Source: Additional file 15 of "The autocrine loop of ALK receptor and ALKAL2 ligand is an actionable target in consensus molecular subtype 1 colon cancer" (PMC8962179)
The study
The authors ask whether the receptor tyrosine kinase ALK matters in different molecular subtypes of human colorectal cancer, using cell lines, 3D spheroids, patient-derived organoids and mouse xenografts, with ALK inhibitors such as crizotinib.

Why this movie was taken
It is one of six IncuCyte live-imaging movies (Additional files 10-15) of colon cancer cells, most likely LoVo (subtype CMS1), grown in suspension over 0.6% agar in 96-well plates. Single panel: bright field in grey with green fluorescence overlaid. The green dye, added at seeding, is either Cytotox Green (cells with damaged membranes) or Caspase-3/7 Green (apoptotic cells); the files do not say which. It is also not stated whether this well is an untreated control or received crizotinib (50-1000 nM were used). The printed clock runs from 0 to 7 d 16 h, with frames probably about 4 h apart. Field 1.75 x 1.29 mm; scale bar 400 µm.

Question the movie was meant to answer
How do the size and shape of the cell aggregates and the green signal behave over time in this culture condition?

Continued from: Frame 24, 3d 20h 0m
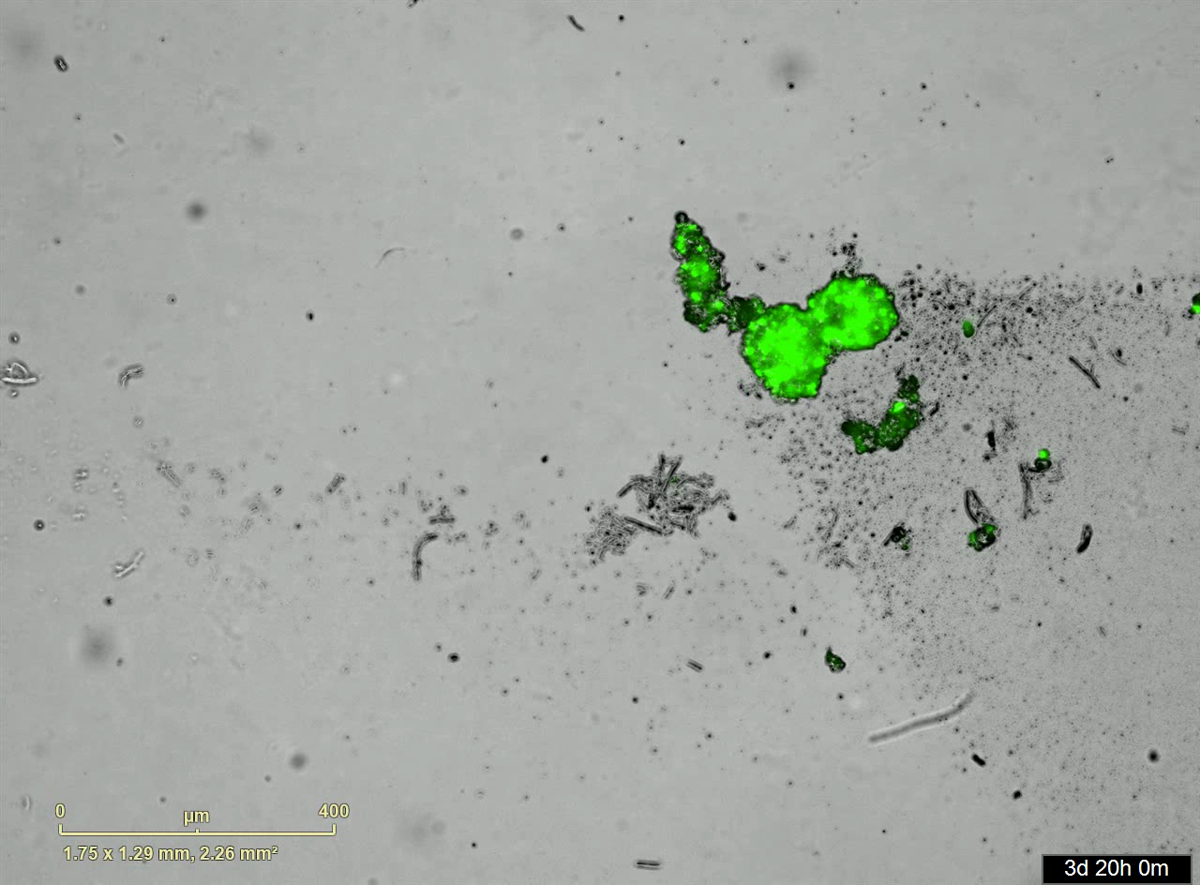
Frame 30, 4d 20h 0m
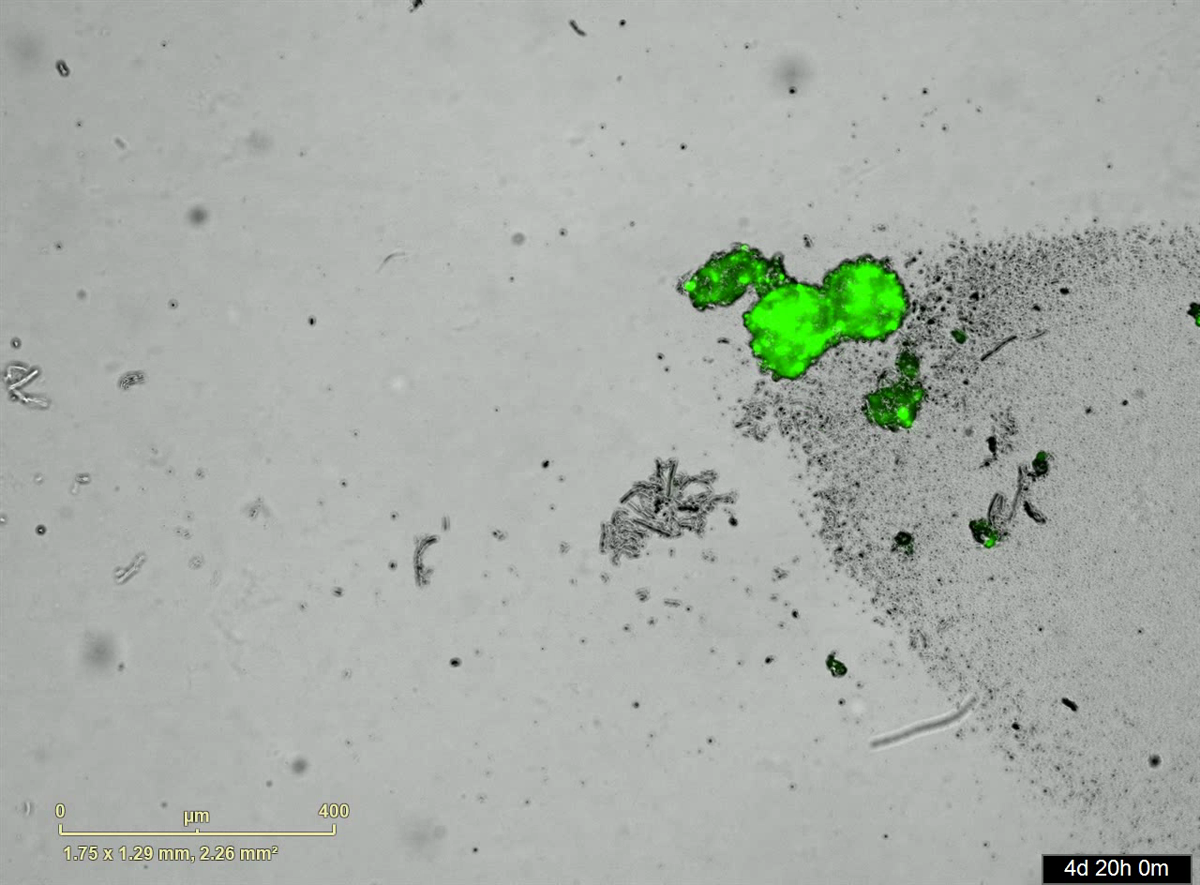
The smaller captured clusters do most of the remodelling over this day, while the dye-rich main lobes barely change. The arm draws its lumps into a thicker, smoother body, mostly by 4d 4h, and its outline shrinks by about a fifth over the day. This is probably spreading junctions and cortical tension. Its length is a poorer guide: it falls from about 185 to 160 µm by 4d 4h but is about 180 µm again when the arm swings straight out at 4d 12h, so folding accounts for part of it. The arm then folds against the nearer main lobe, so the neck still acts as a hinge.

The detached L-shaped chain closes its bend by 4d 8h into a compact body, leaving one small knob, the clump at its tip, that points toward the main lobes by 4d 12h. Only roughly 30 µm remains, but no contact is visible. The main lobes keep their waist, about 70 µm across, and show no growth.

Dye stays nearly confluent in the main lobes. Several isolated dye-positive bodies fade, probably through DNA breakdown, dye loss or bleaching rather than recovery, so falling signal cannot be read as survival.

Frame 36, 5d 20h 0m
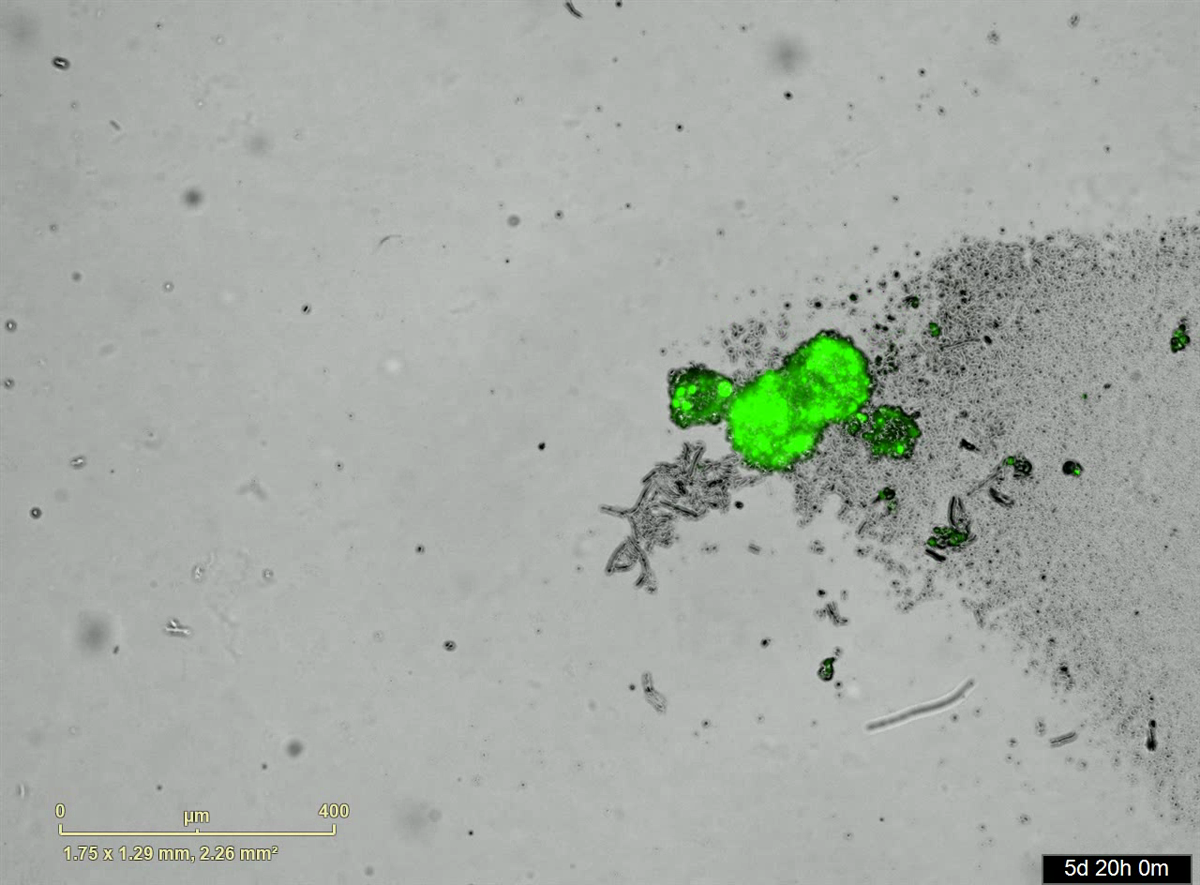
The satellite clusters keep remodelling, and the seam between the main lobes begins to fill. The lobes' waist widens from about 70 to 85 µm by 5d 8h and 95 µm by 5d 20h, while the pair keeps its length and area and the gain survives its turns. Slow fusion is therefore likely, probably through spreading cadherin junctions and cortical tension in surviving cells. The arm draws most of its length into a compact ball by 5d 4h, about 90 µm across by 5d 20h, and its outline shrinks by a further fifth. Its neck shortens without becoming a broad seam, yet it holds when the lobes swing about 70 µm away at 5d 0h and back by 5d 4h.

The detached chain's knob meets the main lobes by 5d 4h and stays beside them. After 5d 16h the group shifts about 150 µm and the chain follows for about 80 µm while pivoting, so the knob is probably adhered.

Nearby, a small dye-positive cluster loosens into a row of rounded bodies by 5d 16h, probably losing cohesion as its cells die. Dye stays nearly confluent in the main lobes but patchy in the satellites, with no clear wave of new death and no growth.

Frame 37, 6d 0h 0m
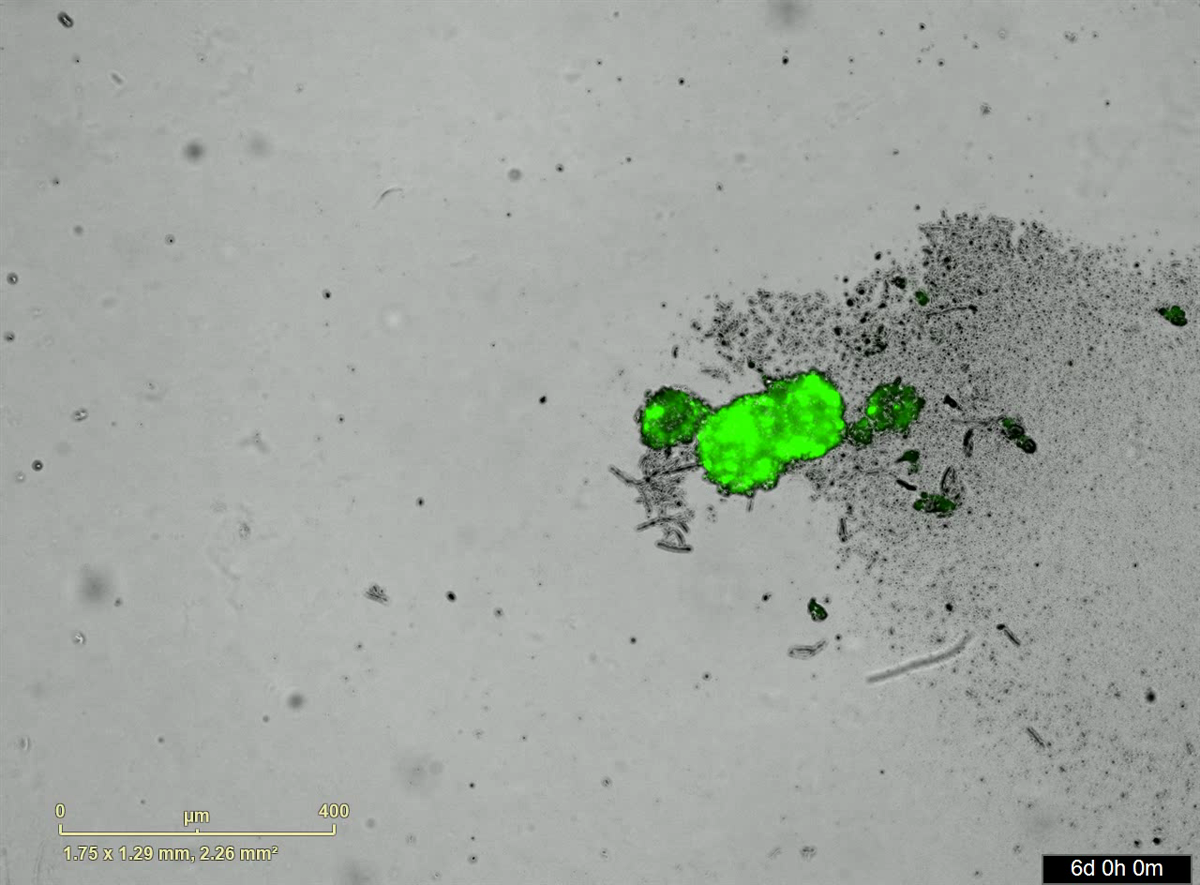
The group's contacts hold as hinges while it is pulled nearly straight. Judged against fixed marks in the well, because the field itself jumped, the two main lobes move about 120 µm and swing into line, and the ball formed by the arm goes with them for about 110 µm. The detached chain moves the same way but only about 40 µm, little more than a loose cluster beside it, while its small knob stays against the lobe and the connection stretches slightly. A weak cadherin-type adhesion could be dragging it, but shared drift would look similar. Fine debris farther out hardly moves, so no general flow carries everything; local rolling of the joined mass is likelier than migration, though its cause is not visible.

The main lobes' waist is still fuller after this turn, about 105 µm, so slow fusion is more plausible, but they do not grow. In both satellites, some sharp dye-positive spots give way to more diffuse signal, perhaps from newly labelled or disintegrating cells, or from rotation or focus. The small cluster I thought had loosened is again a continuous oval, so that apparent loss of cohesion may only have been a change of view.

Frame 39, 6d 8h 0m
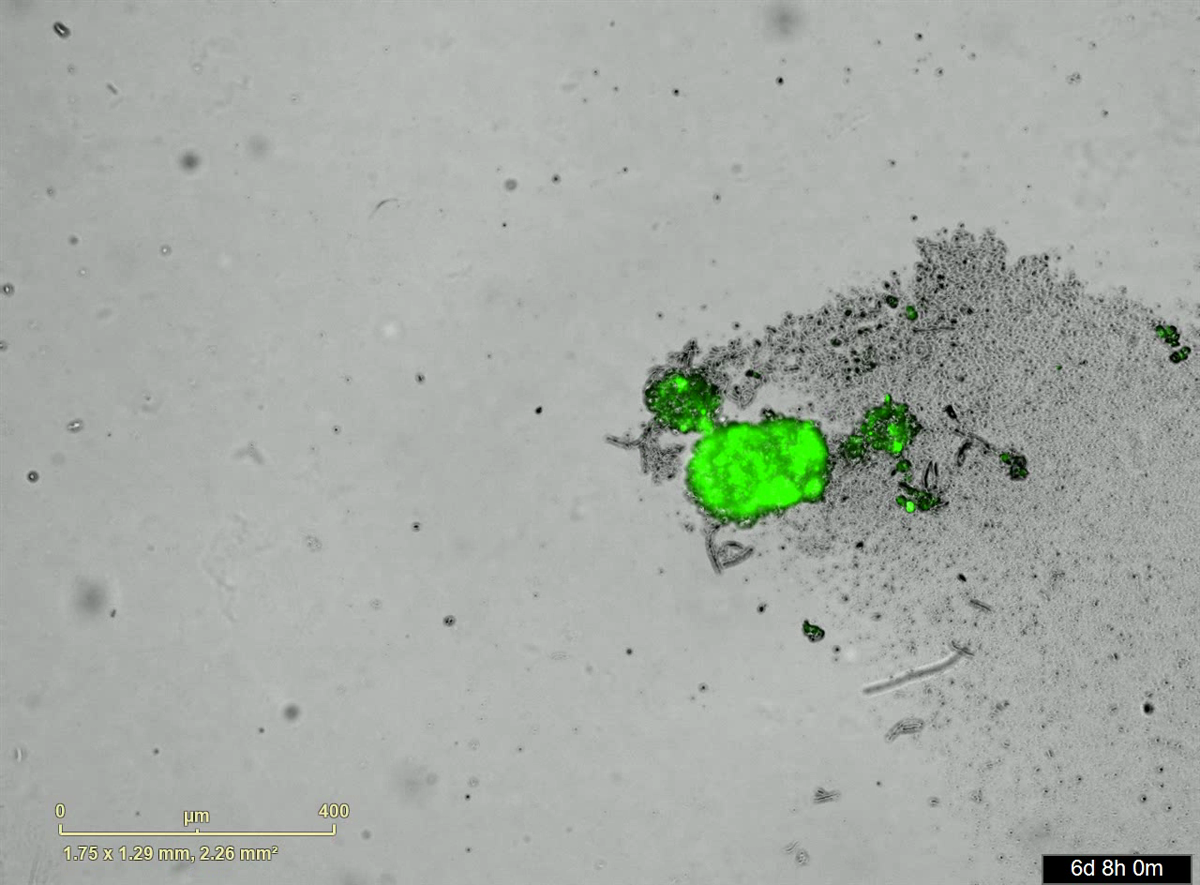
The two main lobes now read as one body, probably because slow fusion is closing the seam between them. By 6d 4h most of the waist has filled and the pair has shortened from about 225 to 210 µm; by 6d 8h it is about 205 µm long and the waist has widened from 105 to 125 µm. Cadherin contacts and cortical tension in surviving cells could do this, though the body also swung through a sizeable angle, so tilt may account for part of it.

The ball formed by the arm remains joined through a narrow, dye-positive bridge as the main body pivots beneath it. This shows that even a neck containing dying cells can hold.

The detached chain is different: its knob now stands about 20 µm from the lobe with no clear cellular bridge, so any adhesion there was weak or absent. Its rim is rougher, with brighter dye-positive bodies protruding, and a distant cluster has come apart into two pieces by 6d 4h. Both suggest weakening cohesion as cells die, although unfolding could mimic it. No aggregate grows.

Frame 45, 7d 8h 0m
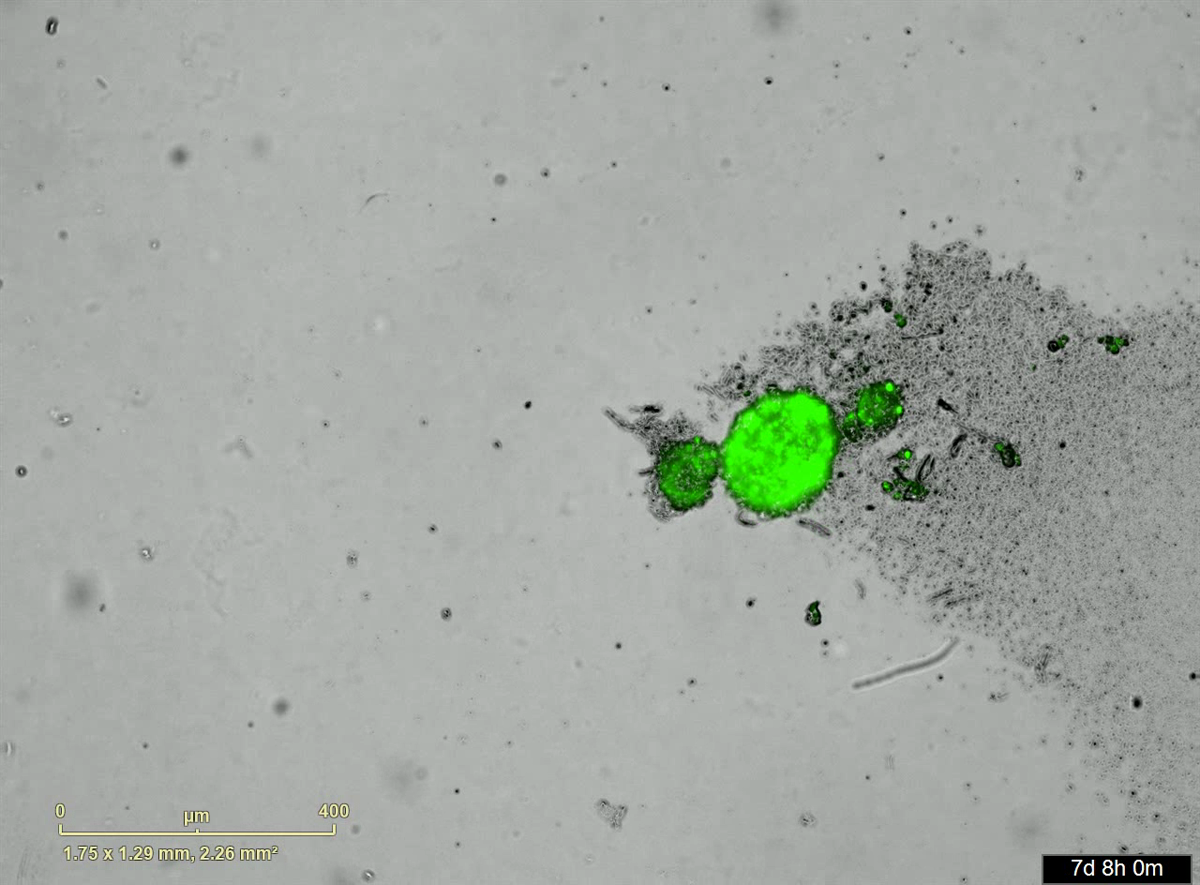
The main body rounds up further, supporting slow fusion of its two former lobes. Its long axis shortens from about 205 to 185 µm, while its short axis widens from about 140 to 160 µm, so its projected area barely changes. That fits tension redistributing existing cells better than growth, probably through survivors at the rim, though the body also turned and tilt may contribute.

The ball formed by the arm swings about its narrow contact, mostly between 6d 20h and 7d 0h, and stays attached. The detached chain becomes smoother and more compact, weakening my reading that its cohesion was failing. Its knob is still some 25 µm clear of the main body at 7d 0h and comes back against it by 7d 4h, but earlier separation means this need not be adhesion.

The distant cluster has truly come apart: its pieces separate to about 80 µm, mostly after 6d 20h. Dye stays nearly confluent in the main body, while the ball's bright spots dim, perhaps through rotation or signal loss rather than recovery.

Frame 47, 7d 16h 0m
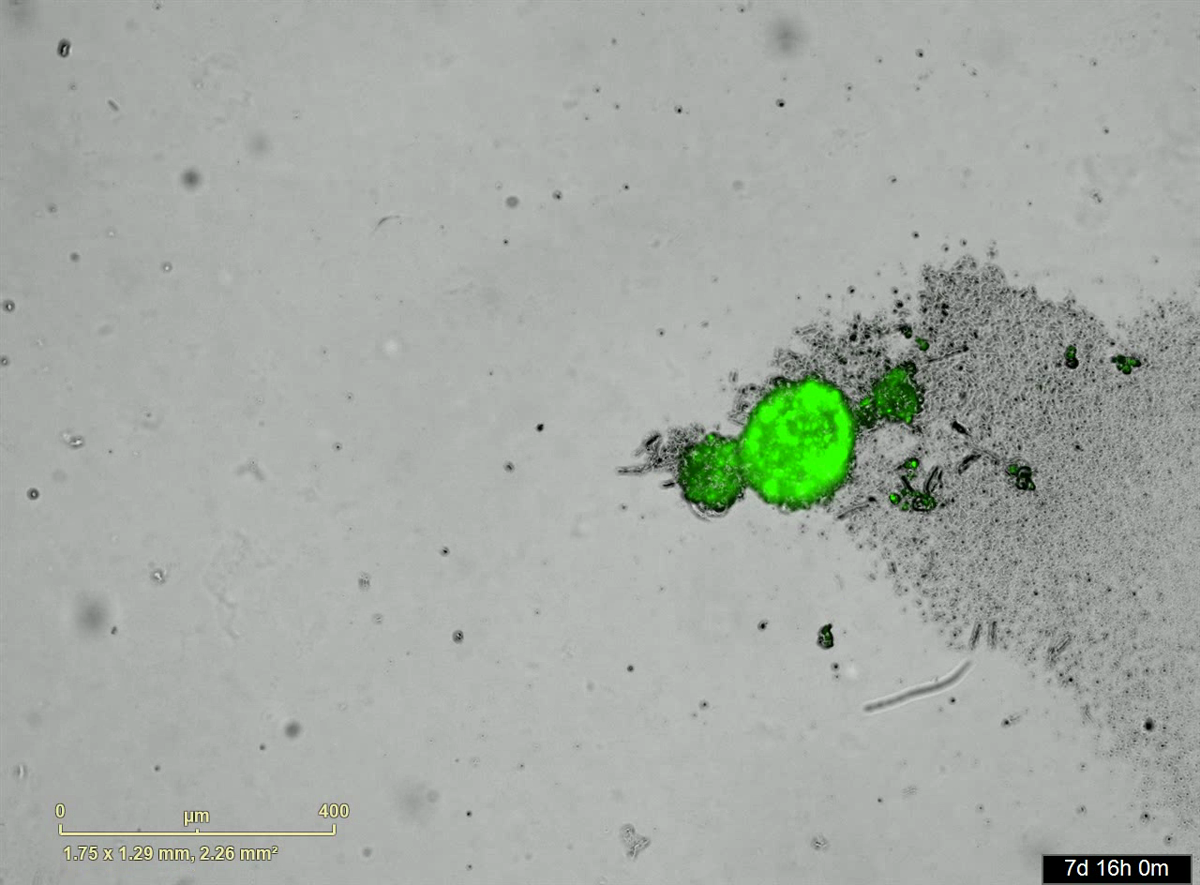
The ball formed by the arm is finally broadening its contact with the main body. Its narrow neck becomes a wider seam by 7d 12h and stays wide at 7d 16h, probably through cadherin junctions spreading under cortical tension, although the two bodies could also partly overlap. The main body keeps its size and nearly round form, so there is still no net growth.

All three bodies shift together by about 45 µm relative to the surrounding debris. The detached chain's knob stays against the main body throughout, making real adhesion there more likely again, though common drift could mimic it.

The detached chain loses its sharp dye spots and has a more angular rim. The main body's signal becomes patchier centrally but remains strong. Loss of DNA or dye from long-dead cells, rotation or focus could explain this, whereas recovery is unlikely. Survivors evidently suffice for cohesion but not visible expansion; without the treatment's identity, this cannot be assigned to ALK.

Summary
Colon cancer cells, probably LoVo, have little to grip on agar, so they depend on one another for adhesion and perhaps survival. At 0 h two knobbly aggregates about 260 µm long lay among small clusters, with dye-positive cells already scattered through them. The large aggregates tightened until about 20 h, probably through cadherin junctions and actomyosin tension, while dye signal spread across them. From 1 d, assembly was mostly by capture: passive movement brought clusters together, and the large bodies touched by 2 d and were joined by 2 d 12 h. Attached clusters moved with the group on narrow necks. Fusion was much slower: the main lobes kept a waist of about 70 µm through 4 d 20 h, which widened to 95 µm by 5 d 20 h and 125 µm by 6 d 8 h, and the body then rounded to roughly 165 by 185 µm at 7 d 16 h. One satellite broadened its contact only near the end. Dye-negative survivors probably did this remodelling, but there was no obvious expansion.

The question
The movie answers the descriptive question. Irregular aggregates compact (0 h to 1 d 8 h), gather into a lobed group (2 d 20 h), keep a waist (4 d 20 h), and end as one nearly round body with two satellites (7 d 16 h). The main body enlarges by fusion and capture; its final projected area is close to that of the two aggregates at 1 d 8 h, though depth is not seen. Dye signal rises over the first 16 h, is roughly level to 3 d, climbs modestly to about 4 d, then stays high. Two of the six companion wells (Additional files 10 and 13) behave quite differently: their cell area grows about fivefold, and dye stays in a core under a broad unlabelled rim. The other three (11, 12 and 14) stay small and strongly labelled, like this one. This well therefore shows failed expansion, not the usual fate of these cells on agar. Files 10 and 13 are probably controls and the others probably drug-treated, but the files do not say so, and even then crizotinib also inhibits MET and ROS1 (PMC11203609), so ALK is not singled out.

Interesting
First, strongly dye-positive lobes still fused, over days. A thin layer of living cells may reshape a mostly dying body. I am fairly sure of fusion, less of the mechanism; in other colon lines, spheroid formation fails without E-cadherin or α-catenin (PMC5773514). Confocal imaging with a live-cell dye, E-cadherin and myosin reporters, plus myosin inhibition, would test it.

Second, the non-expanding aggregates end compact and round, whereas the expanding wells keep a loose, ragged rim, and LoVo spheroids elsewhere are loose and non-spherical (PMC10160076). Roundness here may reflect absence of new rim cells rather than health. I am sure of the difference, not the cause. Labelling S-phase cells and sectioning both kinds of well would test it.

Third, rods and fine particles, sparse at 0 h, became prominent by 1 d 8 h to 2 d 20 h, and the particles later formed a broad sheet. Rods also occur in the expanding wells, so they are not specific to failed growth; a similar sheet appears in file 12 but not in file 14, which also fails to expand. Cell debris, precipitate or microbial growth remain possible. I am confident they accumulate, not what they are. Cell-free wells with and without drug, DNA staining and culture would identify them.

